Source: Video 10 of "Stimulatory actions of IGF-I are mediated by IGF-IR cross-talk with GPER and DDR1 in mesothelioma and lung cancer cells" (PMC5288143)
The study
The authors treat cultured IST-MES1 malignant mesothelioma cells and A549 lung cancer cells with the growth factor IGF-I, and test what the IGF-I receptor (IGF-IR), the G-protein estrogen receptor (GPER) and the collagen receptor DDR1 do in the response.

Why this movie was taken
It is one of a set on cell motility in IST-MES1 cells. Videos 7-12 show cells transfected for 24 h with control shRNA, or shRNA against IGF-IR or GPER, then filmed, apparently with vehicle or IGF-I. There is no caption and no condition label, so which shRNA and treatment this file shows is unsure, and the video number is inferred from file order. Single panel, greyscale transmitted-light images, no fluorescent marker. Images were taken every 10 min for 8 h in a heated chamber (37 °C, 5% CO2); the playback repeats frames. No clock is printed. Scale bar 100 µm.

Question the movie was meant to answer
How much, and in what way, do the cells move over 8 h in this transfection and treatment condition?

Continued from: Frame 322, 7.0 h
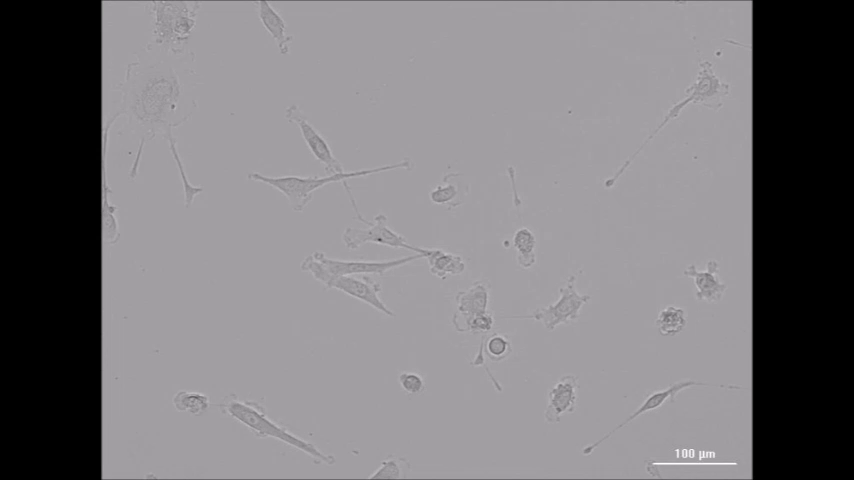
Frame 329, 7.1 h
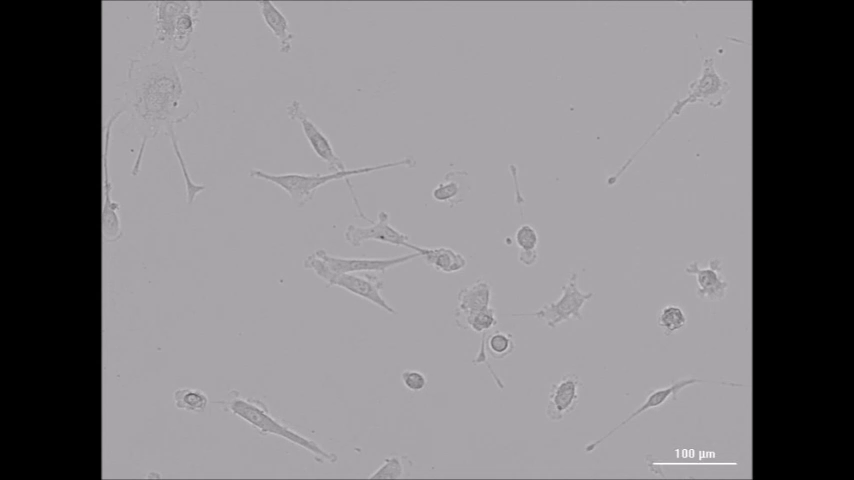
Blebs look drawn in across several rounded cells within this one 10-minute step, so cortical repair may briefly outpace bleb formation. The blebbing cell at the right pulls its ring of lobes into a tighter body with one small pale lobe left. The cell left of the lower-right bipolar cell smooths its body edge while keeping its pale margin, and the junction cell goes from lobed to a smooth oval. Actomyosin rebuilding under the blebs would do this. The previous image is dimmer and softer than those on either side, so part of the shared sharpening is focus and exposure, and the synchrony is weak evidence for a common trigger. The projections of the far-right cell persist.

The small lower-left cell compacts its body inside a pale rim, and its thread to the spindle neighbour is less distinct, so the polarisation suggested at 7.0 h has not developed into movement. The compact cell lying against the spread cell at the upper left edge looks sharper too, but it has been there since the start and has not newly rounded up. Long tails and bipolar cells hold; the common shift is drift.

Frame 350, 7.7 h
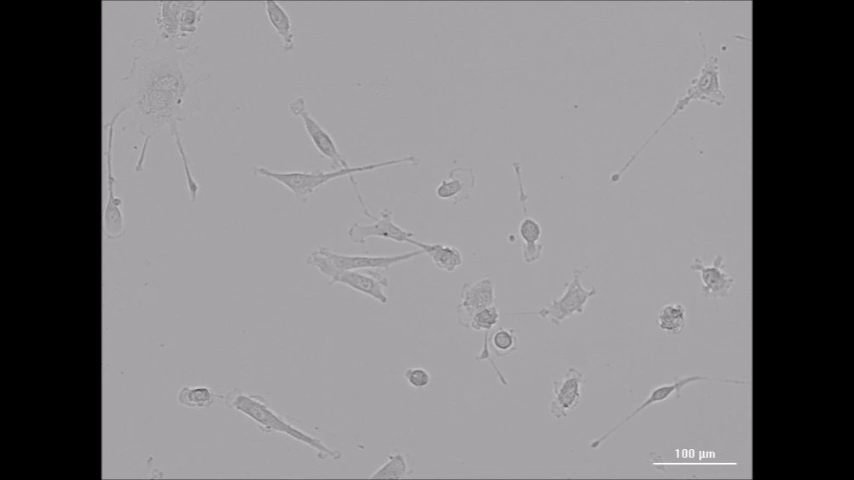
Anchors at the ends of two well-spread cells give way under tension, so adhesion turnover reaches even cells that had held firm. The large spread cell collapses the fan-shaped foot of one process into a narrow club by 7.3 h, and it does not reopen. The lower cell of the central spindle pair keeps its pointed tail until 7.5 h, then retracts it about 15 µm to a blunt end by 7.7 h. That abruptness fits local adhesion failure under stored myosin II tension, and neither body advances appreciably.

The small lower-left cell elongates toward its spindle neighbour, and the thread between them is clear again. The weakening suggested at 7.1 h was therefore temporary or a contrast effect, but the body still gains only a few micrometres.

The upper-right tailed cell narrows its front into a more angular shape while its long tail holds. The blebbing cell at the right re-inflates larger lobes, so the bleb retraction at 7.1 h did not last.

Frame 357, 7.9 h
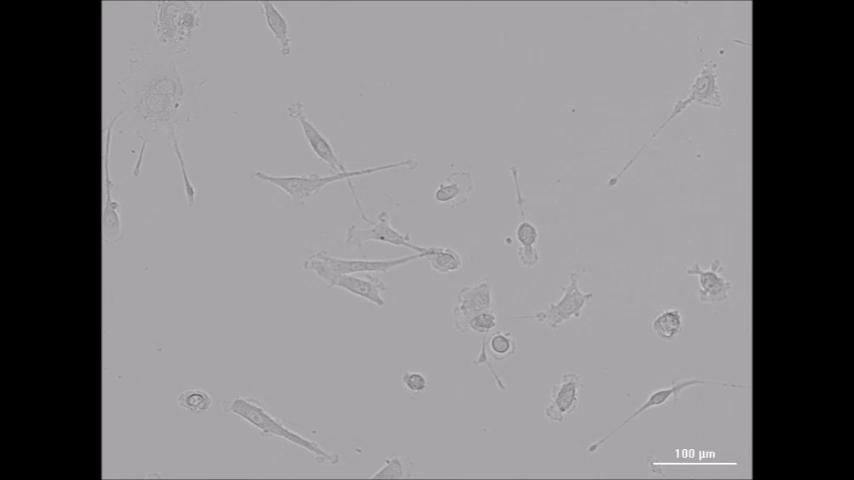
The rounded cells again draw in their blebs while the spread cells hold their anchors, so the recording nears its end with much shape change and little travel. The junction cell turns from a ring of lobes into a smooth oval with a thin margin, its stalk still attached. The blebbing cell at the right and the blebbed partner of the two-cell pair also become smoother, probably as actomyosin rebuilds under their blebs, though this image is softer than the last and fine lobes are harder to see.

The small lower-left cell loses its elongation and its visible thread to the spindle neighbour, rounding up almost in place. Its polarisation was therefore not stabilised into migration. The cell below the slender strand is now pear-shaped and visibly linked to the strand, about 30 µm from where it began.

The far-right cell's projections and the long tails persist. Displacement came mainly from tail contraction, recoil and detachment, with only slow creep besides. Low motility under IGF-I with IGF-IR knocked down fits a need for that receptor, but rounding and weak adhesion could limit travel on their own, so the control-shRNA films are needed before crediting its loss.

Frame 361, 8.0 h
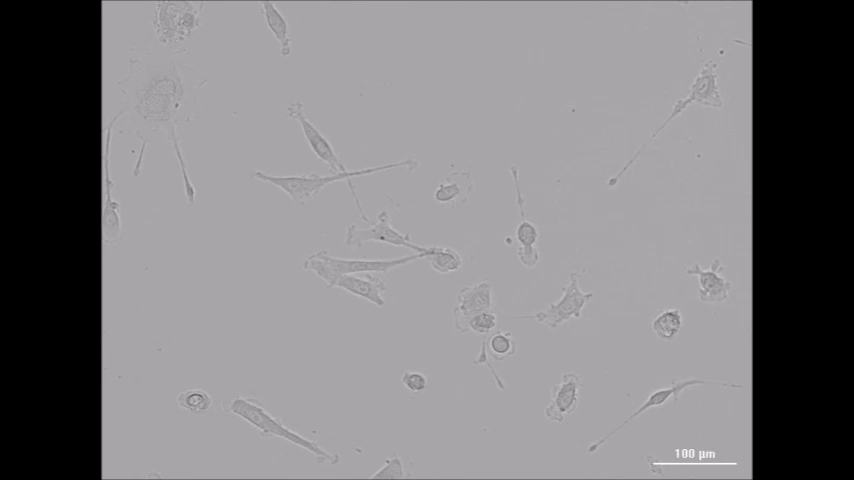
The cells show no visible change over this last step, and this should not be read as the cells becoming quiet. Even the blebbing cell at the right, the junction cell and the small lower-left cell, whose margins have often changed within 10 minutes, keep the same lobes and outlines. Cortical blebs in living cells typically grow and retract within a minute or two, so every bleb matching across 10 minutes is unlikely. This is most probably the same exposure shown again, as the playback repeats frames.

The smoother surfaces seen at 7.9 h therefore cannot be called a lasting state, because blebbing returned after earlier smoothing. The upper-right cell's long tail, the far-right cell's projections and the bipolar cells' anchors also look unchanged, but a repeated image adds no evidence that they are stable. The recording ends with contraction and edge remodelling active through 7.9 h and little sustained crawling.

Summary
These mesothelioma cells balance actin-driven protrusion and adhesion against cortical tension, probably generated by myosin II. Here tension mostly won. In the first hour many cells shortened, rounded and blebbed, and some loose cells were lost, while long bipolar cells and one large spread cell stayed anchored. From about 1.7 h a few cells opened broad margins, including the upper-right tailed cell and the central spindle cell. The central cell's rear recoiled once, by 2.9 h, yet its front barely advanced, so shortening did not become travel. A cell at the far right went from smooth sphere to thin rim to projections and kept them to the end. Others cycled between small blebs and smooth bulges until 7.9 h. Anchors also failed late, at 7.3–7.7 h. I saw no completed division. From 3.3 to 5.8 h the film jumps back and repeats images from about 1–3 h, with only three new ones, so nothing there is a second retraction, regrowth or recoil. About 31 different images remain, roughly 5 h if each is one 10-minute step.

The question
The movie answers partly. The title card reads IGF-I/ ShIGF-IR, so these are IGF-I-treated cells with the receptor knocked down. Shape changes constantly, but most cells end within about 10 µm of where they began, after drift is removed: the upper-right tailed cell, the bipolar cells and the far-right cells hardly travel. The main exception is the small lower-left cell, which ends roughly 80 µm away near the tip of its original process, nearly all of it within the first 2.3 h. It was probably hauled by contraction against that anchor. The cell below the slender strand creeps about 30 µm. Recoil and detachment cause other shifts; sustained crawling is rare. Low motility fits a need for IGF-IR, but the vehicle/shIGF-IR film also shows mostly anchored cells, and without tracking against the IGF-I/control-shRNA condition the effect cannot be assigned to receptor loss. Rates per hour are unsafe because of the repeats.

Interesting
The cell below the slender strand moves slowly and almost steadily toward it, about half the distance by 2.3 h, and ends pear-shaped and visibly joined to it, with a pale lobe at its other end. An old retraction fibre may guide or pull it. Confidence is high for the movement, low for the cause; image membrane, integrins and collagen, and block DDR1 or ROCK.

A rounded cell in the lower-centre cluster is a smooth sphere with a thin rim by 2.3–2.9 h and stays so in every later new image, about 3 h at 10 minutes per step. It could be mitotically arrested or simply failing to spread. The persistence is fairly sure, the cause unknown; label DNA and tubulin.

A rounded cell at the right edge is present in the first showing of the 1.2–2.3 h images and absent from their repeats, which otherwise match. Its loss cannot be read as detachment, and cell counts or tracks from this film should be checked against the original image series. Confidence in the difference is high; its reason is unknown.

